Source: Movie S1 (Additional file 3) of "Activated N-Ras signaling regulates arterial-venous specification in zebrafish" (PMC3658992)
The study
The authors use Cre/loxP transgenic zebrafish to switch on a constitutively active human N-Ras (hNRASD12) in lmo2-expressing blood and endothelial cells, and examine blood and vessel development in the embryos.

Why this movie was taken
It is one of four movies of living embryos at 28 hours post fertilization (hpf), covering the trunk and the head of two genotypes. This one shows the trunk of a β-actin:LDL-hNRASD12;wild-type embryo, which carries the loxP-DsRed-loxP-hNRASD12 transgene but no lmo2:Cre; the authors use this genotype as the control. Single panel, greyscale transmitted light; no fluorescent marker is shown. According to the paper, the main trunk vessels at this stage are the dorsal aorta and the posterior cardinal vein; they are not labelled in the frames. The file has 50 frames. Frame interval, playback speed and scale are not given. The file number (S3) differs from the movie number (S1); the identification follows the caption.

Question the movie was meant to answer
What is the state of blood circulation in the trunk of this embryo?

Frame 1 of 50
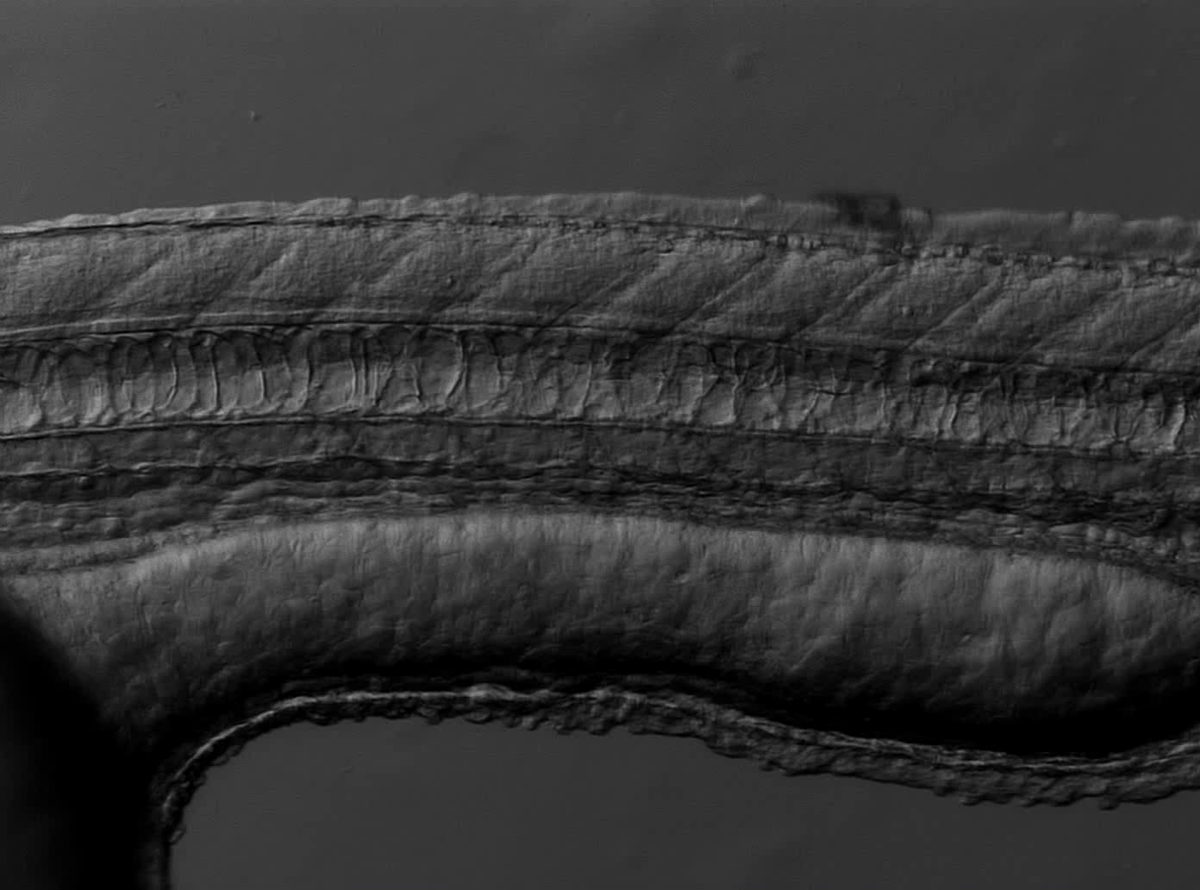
This is the trunk of a living 28 hpf zebrafish embryo, in which the heart should recently have begun driving blood around a simple loop. In wild-type zebrafish, the dorsal aorta carries primitive red cells tailward beneath the notochord, and the posterior cardinal vein below it returns them toward the heart. The red cells arise largely from the same lmo2-expressing mesoderm that also supplies endothelium, so activated N-Ras there could disturb both blood and vessels. This embryo lacks Cre: the floxed DsRed cassette should remain in place and keep hNRASD12 silent, making it the baseline for whether trunk blood flows.

The axial tissues look well formed. Large vacuolated cells fill the notochord, which stiffens the body, and oblique boundaries divide the myotomes into regular segments. Below, the yolk extension runs back from the dark yolk ball, placing the head toward that end. Long, parallel bands between notochord and yolk extension lie where the aorta and vein should run; the upper band is probably the aorta, with the vein beneath, though their walls are hard to separate from neighbouring tissue. Rounded textures in these bands could be blood cells, but one still frame cannot show whether they are moving. Displacement along the bands in later frames would be the test.

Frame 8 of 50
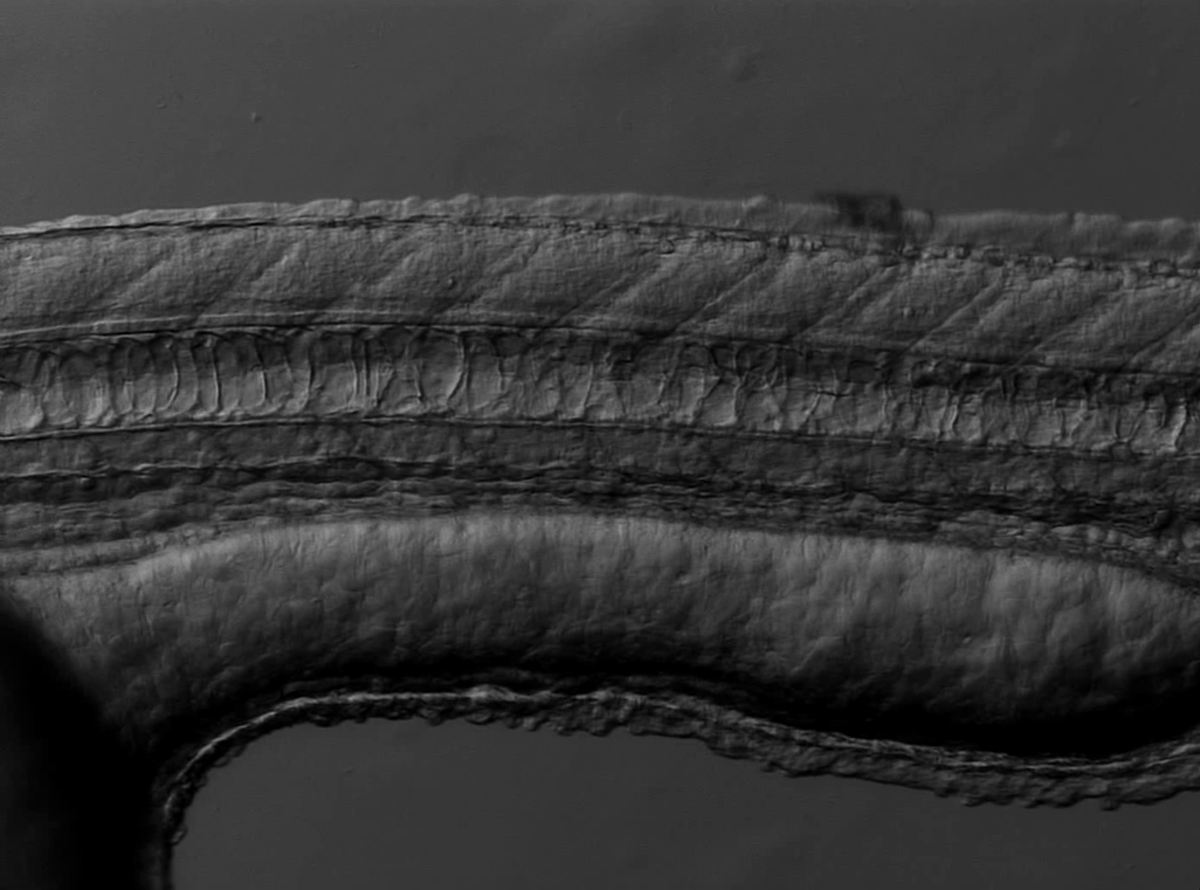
Blood is circulating in both trunk vessels. In the dorsal aorta, directly beneath the notochord, a train of blood cells sweeps tailward: it lies near the yolk ball at frame 5, over the middle of the yolk extension at frame 6, and farther tailward at frame 7. Each step covers about two and a half myotome lengths, so neighbouring frames show different cells at any one spot and the aorta is easily mistaken for quiet. Flow away from the heart in the aorta is what a beating heart should produce.

The posterior cardinal vein, above the yolk extension, turns over most strongly near the yolk ball. Its pattern of cells matches best between frames when shifted headward by about half a myotome, as expected for blood returning to the heart. Slower venous flow fits a vein that looks about twice as wide as the aorta here, because vessels in series must carry similar volumes.

The notochord and myotomes stay fixed relative to each other, and a dark band between the two vessels barely changes, so body movement does not explain the motion. A small round body in that band stays put and is probably resident tissue rather than a circulating cell.

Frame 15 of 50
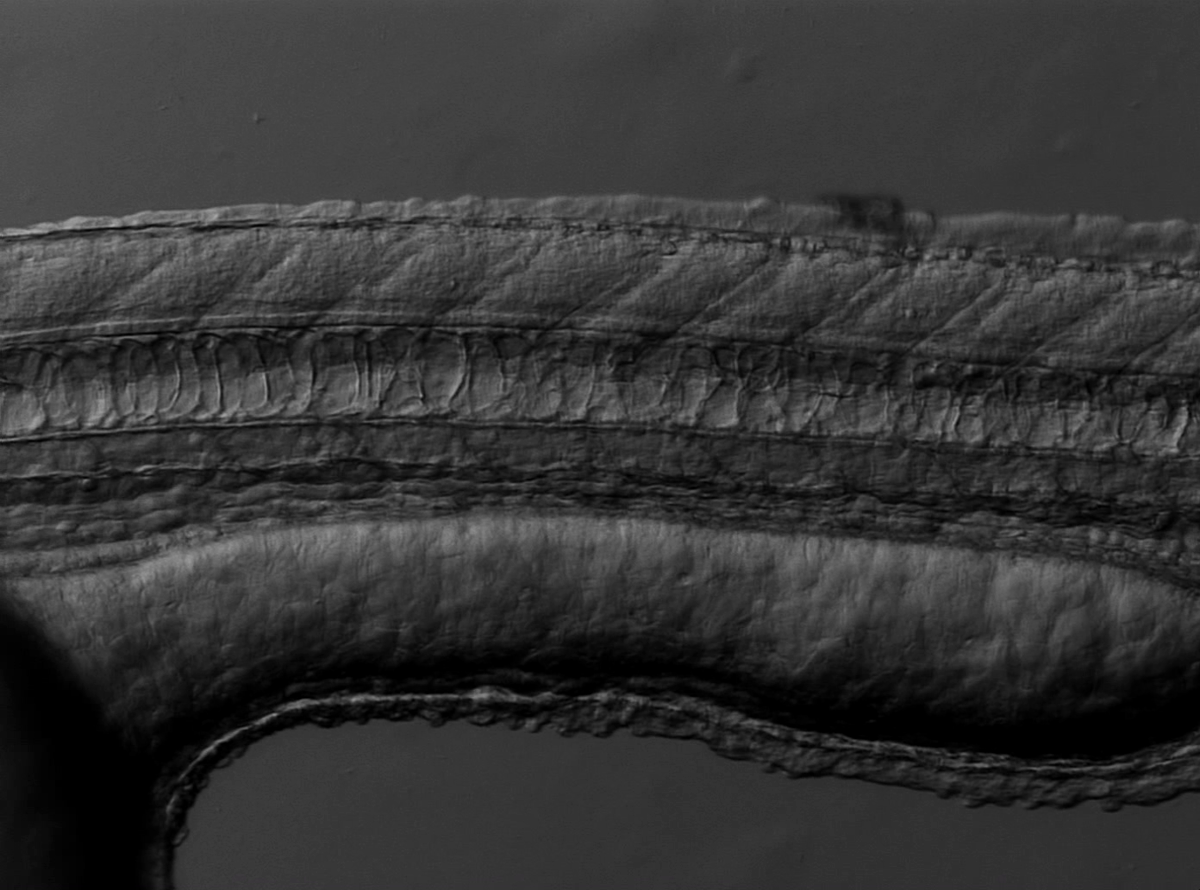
The circuit keeps running, with cells moving tailward in the dorsal aorta and headward in the posterior cardinal vein. The aortic pattern still advances about two and a half myotome lengths per frame, while the venous pattern near the yolk ball moves back by about half a myotome. This opposite movement in neighbouring vessels is the signature of a closed loop. A drifting embryo or a focus change would not move cells in opposite directions.

The vein near the yolk ball stays filled while its cells are replaced from frame to frame, so cells leaving this stretch are matched by others arriving. The tailward stretch of the vein also carries more moving cells than in the opening frames. In the aorta, cells come in uneven clusters with gaps between them, probably because few red cells have yet joined the stream and they are not evenly mixed.

The notochord vacuoles, the dark band between the vessels and the small round body in it keep their arrangement, so wall pulsing is a weaker explanation than flow.

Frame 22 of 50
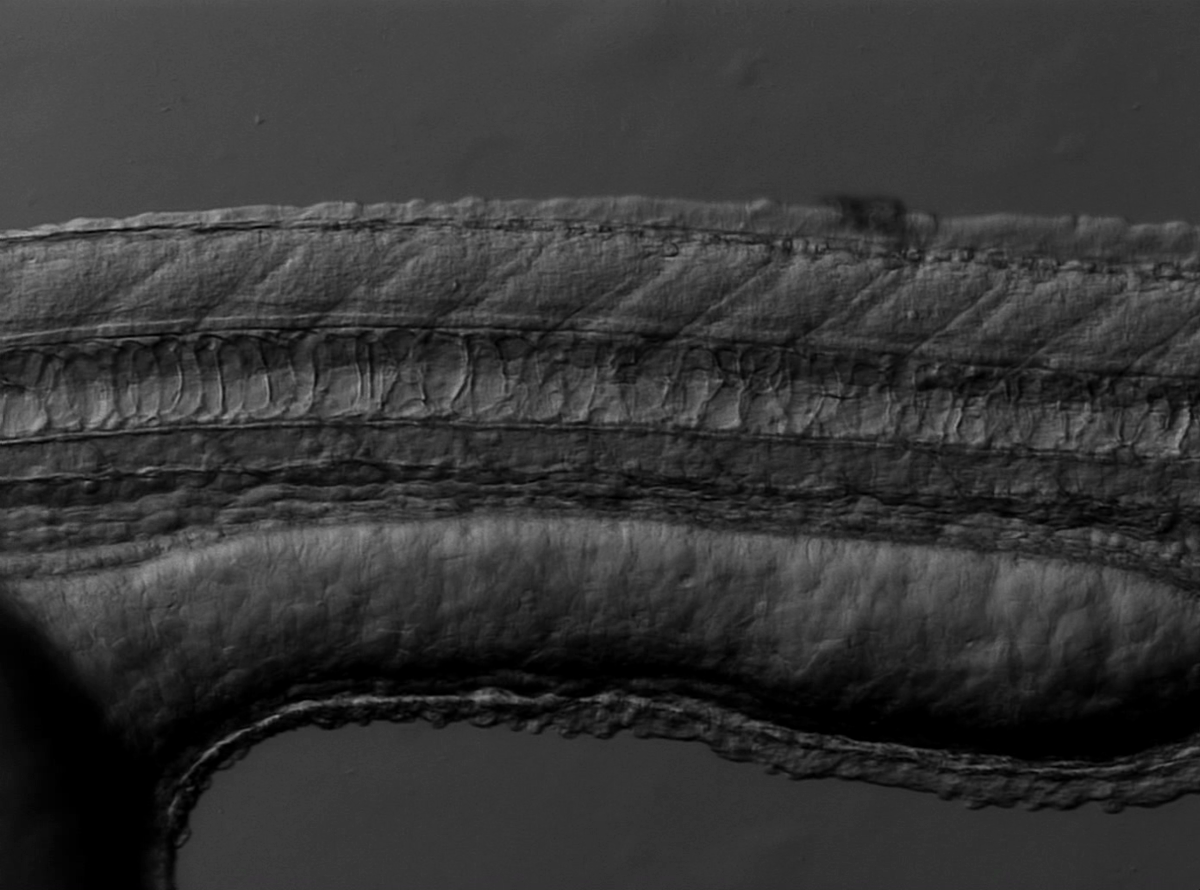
Both trunk vessels continue to carry blood, with no sign that flow is starting, stopping or building up a plug. In the dorsal aorta one small group of cells can be followed tailward from beside the yolk ball at frame 18 through successive positions at frames 19, 20 and 21. Each step again covers about two and a half myotome lengths. The group does not return, so these cells are being carried through rather than rocked in place.

In the posterior cardinal vein near the yolk ball, rounded and streaked contours keep changing, and their pattern still shifts headward by about half a myotome per frame. Any beading is brief and reflects which cells happen to be passing, rather than progressive crowding.

The notochord, myotomes and small round body between the vessels keep their arrangement. Wild-type embryos of this age can coil spontaneously, so this one is probably anaesthetised or restrained, and muscle contraction is not stirring the blood. The heart, out of view, is the likely drive.

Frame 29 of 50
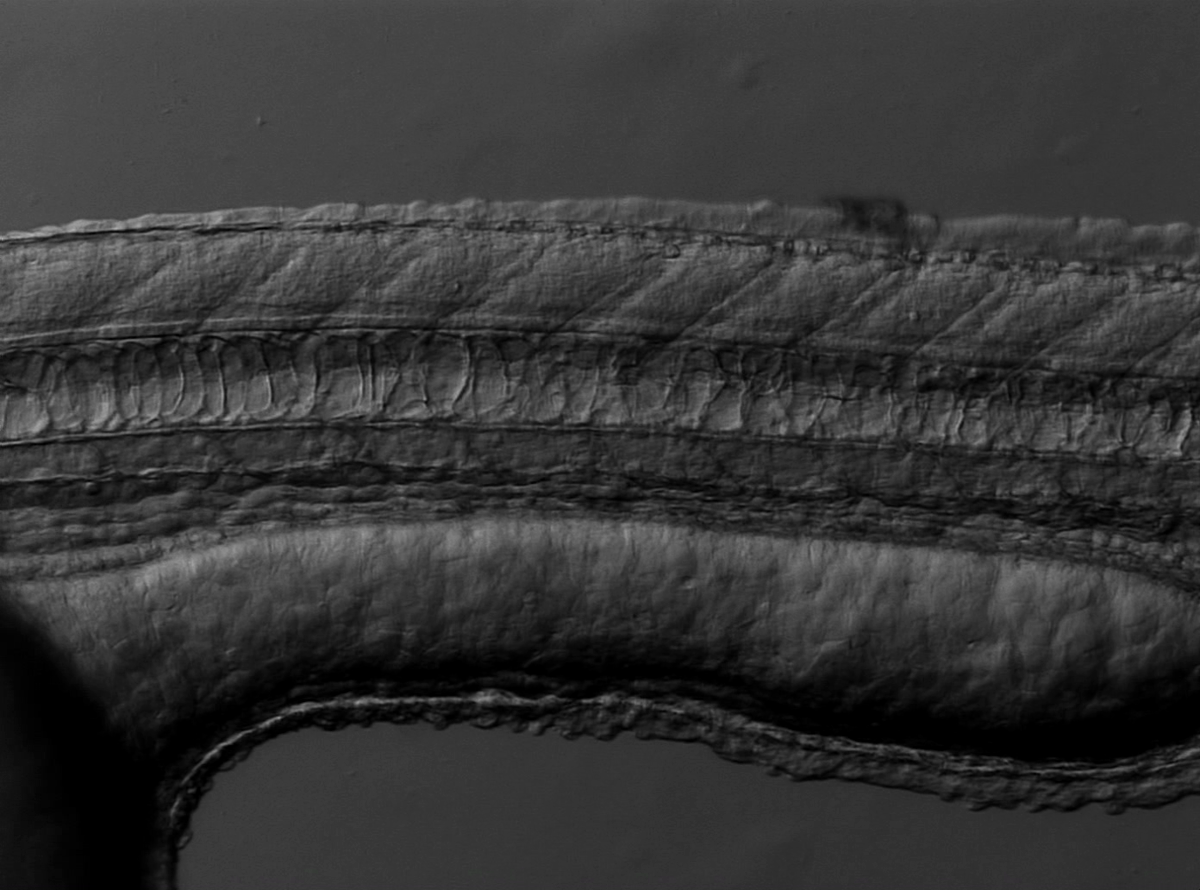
Venous return is now visible cell by cell. Where moving cells are sparse in the posterior cardinal vein, over the middle of the yolk extension, one probable blood cell can be followed headward from frame 23 to frame 28. It travels about two myotome lengths, mostly about a third of a myotome per frame, without reversing. This shows net passage toward the heart rather than cells rocking back and forth with each heartbeat.

Near the yolk ball the vein remains full of moving cells. In the dorsal aorta the pattern still advances tailward at its earlier pace, but the passing cells have become sparser or fainter since about frame 21. The notochord and aortic wall are as sharp as before, so a general loss of focus is unlikely. Fewer cells may be entering the aorta, or they may be travelling outside the focal plane. Venous movement has not slowed to match, so this is not a stoppage.

Flow without obstruction fits the expected silence of hNRASD12 without Cre, but the frames do not report expression.

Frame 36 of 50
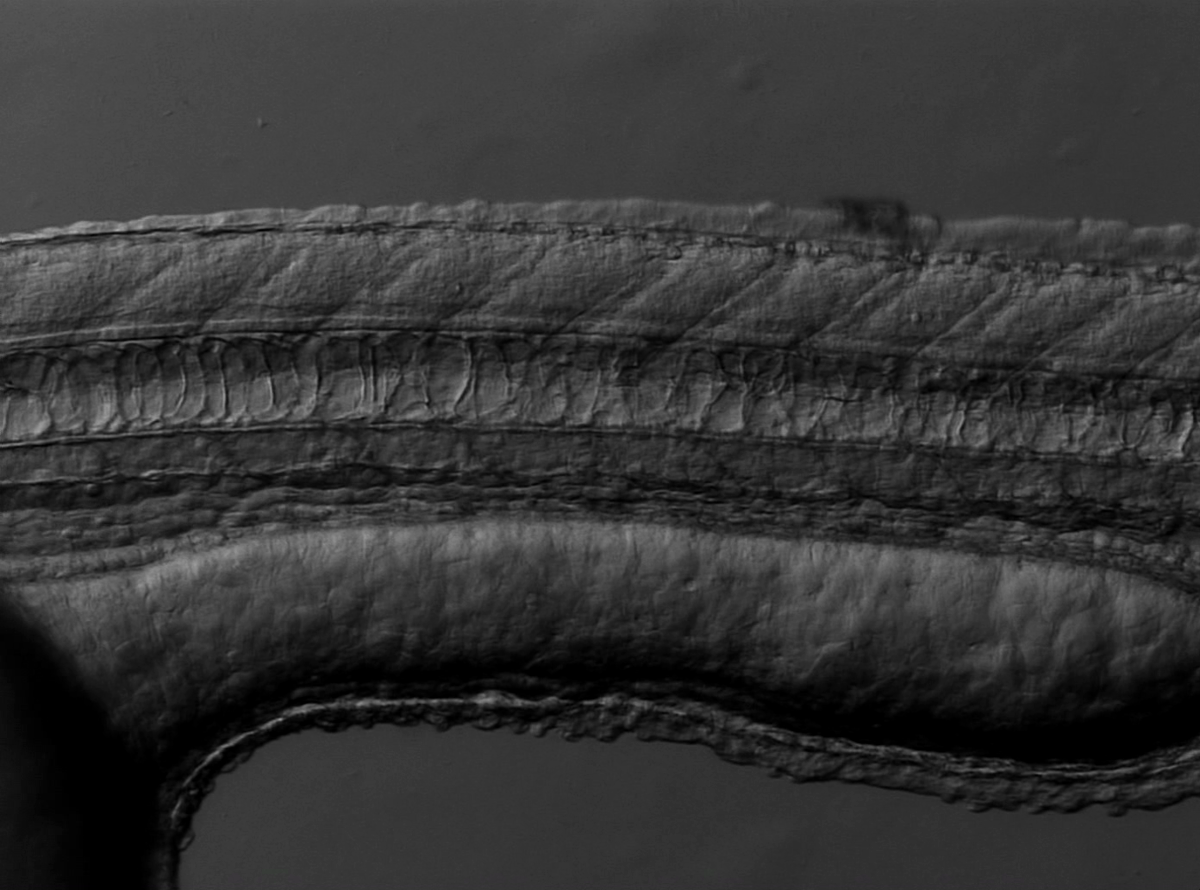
The circulation holds a steady state, with tailward flow in the dorsal aorta and headward flow in the posterior cardinal vein. Aortic cells remain sparser or fainter than early in the movie, yet they still step about two and a half myotome lengths per frame. The drive therefore seems unchanged even though fewer cells are seen. The vein near the yolk ball stays crowded with moving cells and shows no emptying, swelling or growing plug.

Not everything between the aorta and the yolk extension is vein. The dark band between the two vessels and the thin strip against the yolk both keep their texture while the vein between them turns over, so the moving blood is confined to a channel. In zebrafish of this age the pronephric ducts and gut endoderm lie in this region, and the strip on the yolk is probably such tissue. The small round body in the dark band also stays put, which fits resident tissue outside the stream.

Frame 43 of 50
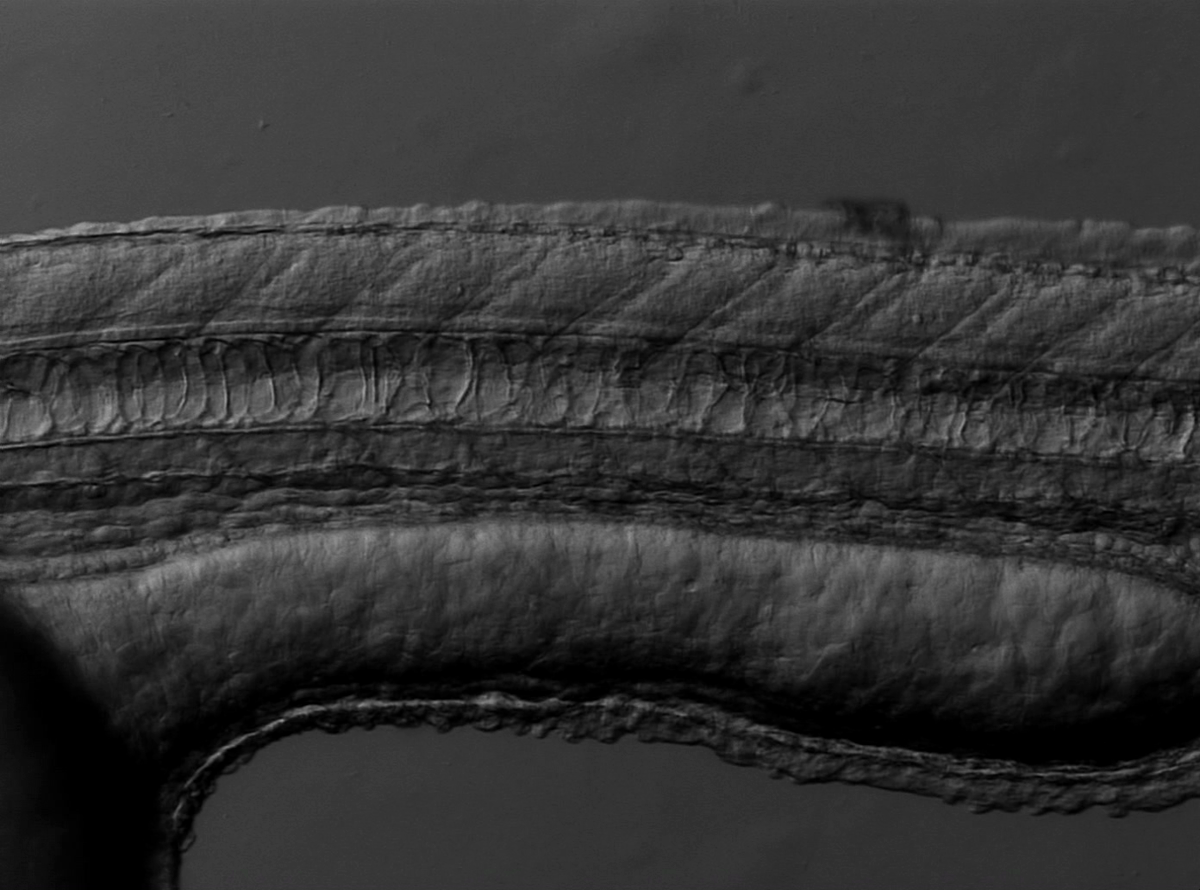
The trunk circulation shows no new phase. The posterior cardinal vein near the yolk ball keeps replacing its rounded cells from frame to frame, and cells also keep moving in its tailward stretch beside the far end of the yolk extension. Movement is therefore present at both ends of the vein in view, although the middle stretch shows less of it. That stretch may be narrower, carry fewer cells in focus, or be covered by other tissue.

Sparse cells continue to pass through the dorsal aorta. Over these frames the cell patterns match less firmly between exposures than before, so the direction in each vessel is less certain here. The best matches still point tailward in the aorta and headward in the vein.

The thin strip against the yolk and the dark band between the vessels hold their texture, so the change stays inside the two vessels. No lasting cluster forms in either vessel, as would be expected if cells were sticking or a channel were closing.

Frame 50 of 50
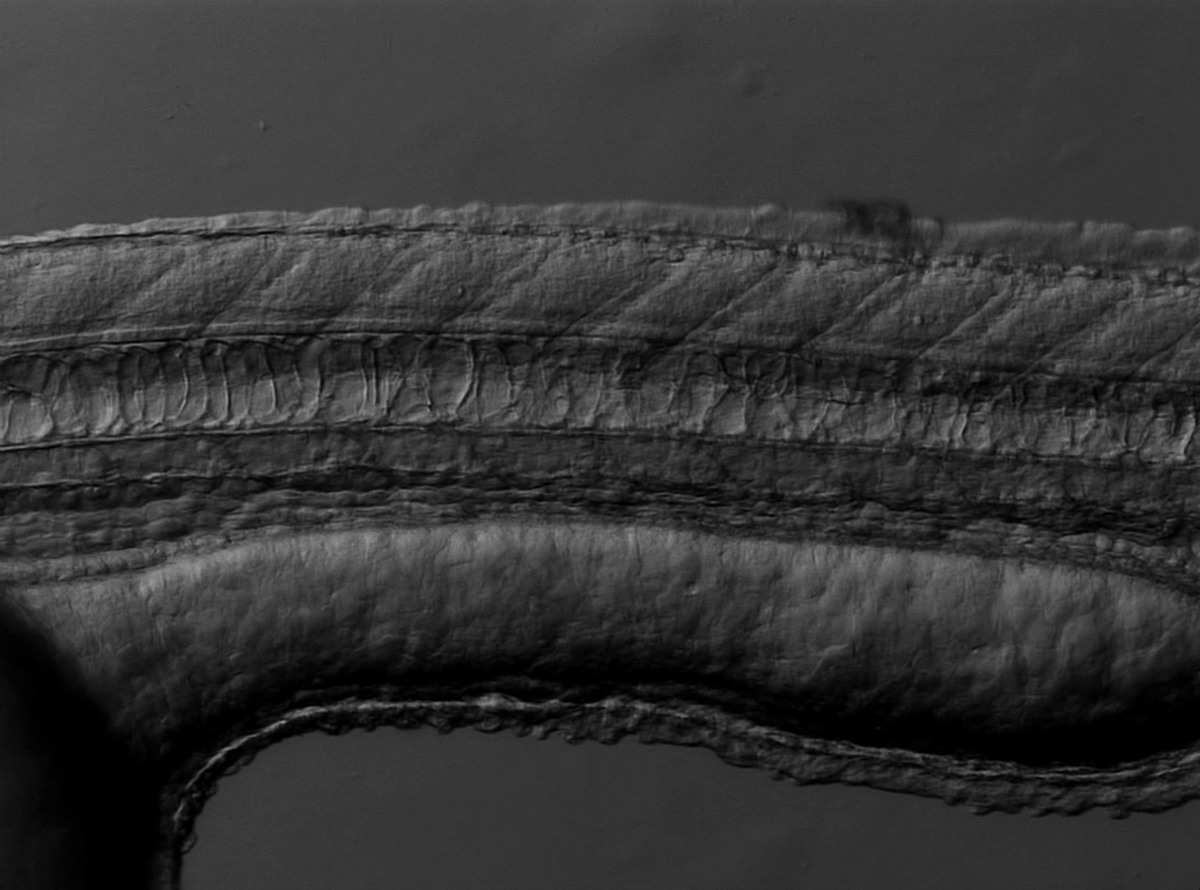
Blood is still circulating at the end of the movie, with no slowing or stasis. The dorsal aorta carries cells tailward by about two and a half myotome lengths per frame, as it did at the start. The vein near the yolk ball is still turning over, and its best-matching shift is again about half a myotome headward. Aortic cells remain sparser or fainter than in the opening frames, while the vein is about as busy as before.

Taken together, the frames show active through-flow in both axial vessels of this control: away from the heart in the aorta, back toward it in the vein. Cell groups in the aorta and a probable single cell in the vein were followed over several frames without reversing, so rocking with the heartbeat or wall pulsing cannot explain the movement. No plug or pooling develops. That is what wild-type embryos show at this age, and it fits hNRASD12 remaining silent without Cre, although expression is not reported here. Absolute speed cannot be given without a frame interval and scale, and the tail loop joining the two vessels is out of view.

